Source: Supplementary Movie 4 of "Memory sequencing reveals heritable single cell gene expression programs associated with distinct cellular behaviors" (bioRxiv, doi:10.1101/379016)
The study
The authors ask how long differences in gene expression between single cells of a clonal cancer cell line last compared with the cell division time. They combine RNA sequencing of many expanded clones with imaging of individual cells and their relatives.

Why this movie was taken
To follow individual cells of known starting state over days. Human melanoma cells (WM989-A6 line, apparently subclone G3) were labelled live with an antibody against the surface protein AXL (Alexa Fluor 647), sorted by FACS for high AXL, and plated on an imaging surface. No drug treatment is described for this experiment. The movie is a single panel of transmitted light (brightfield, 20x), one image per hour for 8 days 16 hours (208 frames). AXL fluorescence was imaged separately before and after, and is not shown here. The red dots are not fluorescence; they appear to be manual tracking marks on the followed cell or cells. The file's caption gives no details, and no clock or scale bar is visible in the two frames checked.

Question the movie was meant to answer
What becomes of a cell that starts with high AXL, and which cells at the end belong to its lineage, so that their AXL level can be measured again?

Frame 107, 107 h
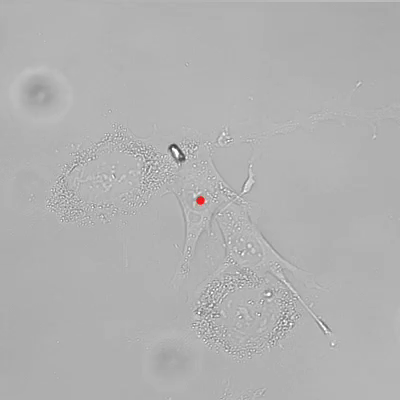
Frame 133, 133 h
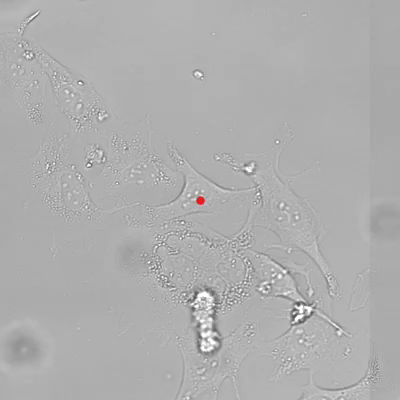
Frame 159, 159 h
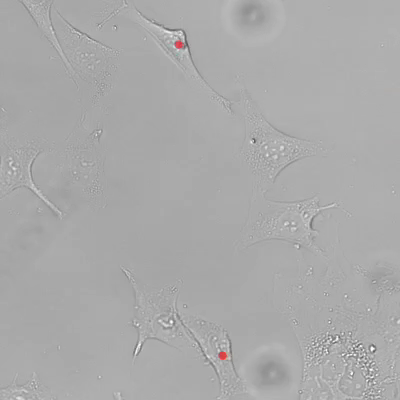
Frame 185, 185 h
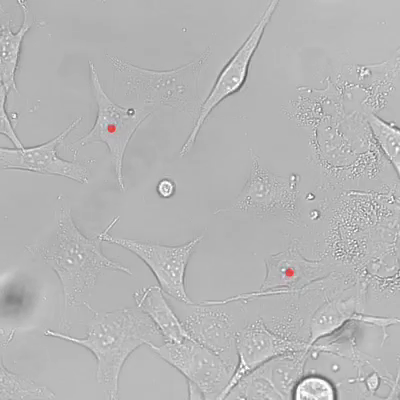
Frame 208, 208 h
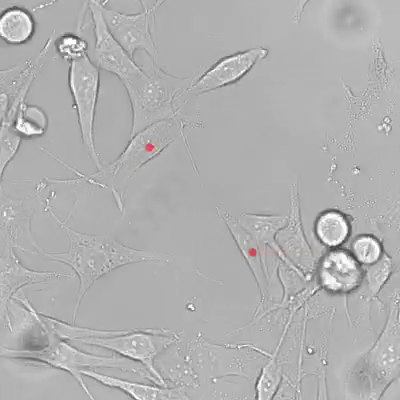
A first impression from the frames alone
One branch carries a persistent particle for over two days and apparently keeps it through division, so it could serve as a natural lineage tag. Frames: a small round body lies by the marked cell's process at 142 h, and dark inclusions are noted in the cell at 147 h. From 154 h a compact dark dot lies within about a cell length of the upper marked cell in nearly every sampled frame (154, 159, 160, 166, 172, 178, 184, 185, 190, 196, 202 h), although that cell migrates and divides at 181 h. No comparable dot follows the lower sister. An unmarked cell also carries one at 159 to 160 h. Inference: the particle is engulfed or firmly attached and passes to one daughter only. That would give an independent check on which cell kept the mark at 181 h, and would be a visible case of unequal inheritance of a cargo. Whether the 142 h body and the later dot are the same object is not proven.

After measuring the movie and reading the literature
Debris speck rides a melanoma cell, then leaves
In one melanoma cell line of descent, a single dark speck stays with the marked cell for about two days around one division, but after that division it first sits between the two sisters, and in the last hours it leaves for bare dish and a neighbour, so it most likely is debris stuck to the outside and is not a safe lineage tag.

Two things the claim needs could not be tested: whether the particle is inside the cell, and whether it is one object across the rounded frames at 148 and 181 h. Everything here concerns one particle on one cell line of descent.

The dot is real. It was located near the upper marked cell in 48 of 53 hourly frames from 149 to 201 h, at a median of 24 px and never beyond 43 px from the mark. Measured against blurred marks on the dish it ranges over almost 300 px. Its steps follow the upper cell (r 0.86 and 0.79, 39 steps, weak frames left out) more than the lower sister (0.19 and 0.22), and no time-shifted control exceeds 0.21 against 0.84 for the real order. Two results go against a simple reading: from 165 to 180 h, when the cell hardly migrates, the dot follows the upper cell poorly in one axis (0.41, against 0.79 for the lower sister), and it wanders within the cell by 10-13 px per hour throughout.

One-sided inheritance is not shown at either division. At 148 h the rounded cells hide the origin; before it, dark specks beside a larger round body arrive from a neighbour, and the lower sister leaves with a bright clump of its own. At 181 h the dot cannot be made out. At 182 it lies in the gap nearer the unmarked sister, and by 183-184 at the edge of the marked cell. From 195 to 202 it sits on or outside the outline in 8 of 8 frames. At 203 it is on bare dish and at 207 against an unmarked neighbour.

The best reading is debris stuck to the surface, dragged and then shed. Before 181 h only 3 frames show it clearly at the edge, so a period inside the cell is possible. Centre brightness gave no depth information. A midbody remnant is a weaker rival.

The dot supports continuity of the mark between divisions. It cannot decide which daughter was followed at 181 h, and it had left before the final AXL staining.

Movie 5 gave neither a clear repeat nor a usable negative. The source paper's Figure 2D, Supplementary Figure 6 and Supplementary Note 1 do not mention it. Nearest known work is PMC2535564, where engulfed beads are shared between daughter cells by chance; PMC3400648 uses loaded vesicles for lineage trees. One speck adds nothing general, only a caution against using debris as a tag.

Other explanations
(1) Engulfed cargo, later passed on and expelled. For: over the cell for most of 153-180, dark inclusions at 147. Against: gap at 182, edge positions at 195-202, bare dish at 203. Probability 0.15.
(2) Midbody remnant of the 148 h division on the surface. For: at 149 the dot lies between the new sisters. Against: similar dark specks at 144-147; 7-8 px looks large for one (no scale bar in the movie, so inferred). Probability 0.05.
(3) Several particles in turn. For: identity is unproven across 148 and 181. Against: usually one candidate of constant look near the cell in each visible frame of 149-180 and 182-201. Probability 0.05.
(4) Fixed on dish or camera. Rejected for the record as a whole (289 x 297 px range; vector correlation 0.84, shifted controls at most 0.21), though 165-180 alone does not separate the upper cell from the lower one.

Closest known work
Nearest: PMC2535564 (passages opened). Macrophage-like cells divide with engulfed beads or yeast; beads are shared as by chance, and all-to-one-daughter outcomes are described. Same: particle followed through division in time-lapse. Differs: proven internal cargo, many divisions, macrophages.
PMC3400648 (passages opened): quantum-dot vesicles in A549 cells used to build lineage trees; deliberate internal labels, unlike one stray speck.
PMC10937934 (passages opened): fibroblasts take up and transport microdiamonds and latex beads; no division result in the passages read.
PMC7835369 (passages opened): internalised laser particles track HeLa cells over 2 h.
PMC10197175 (microlaser barcoding review; search for division and daughter gave no match).
PMC5299216 (abstract only): surface-bound bead carried on the lamellipodium.
Left as new: nothing general; only that one unlabelled speck in this movie is unreliable as a tag.

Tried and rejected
Whole-frame correlation on raw images gave low scores (about 0.12-0.39), so block voting on blurred dish marks was used; its two-step check failed at 153-154, and leaving out 153-155 lowered r from 0.91/0.82 to 0.86/0.79. The count of 49 was corrected to 48 after removing a false hit at 181. The focal-height argument was withdrawn (confounded by the mark). The ring detector gives false candidates in dense late frames, so 198 and 202-208 rest also on the eye. Movie 5 brightest-spot search unusable.

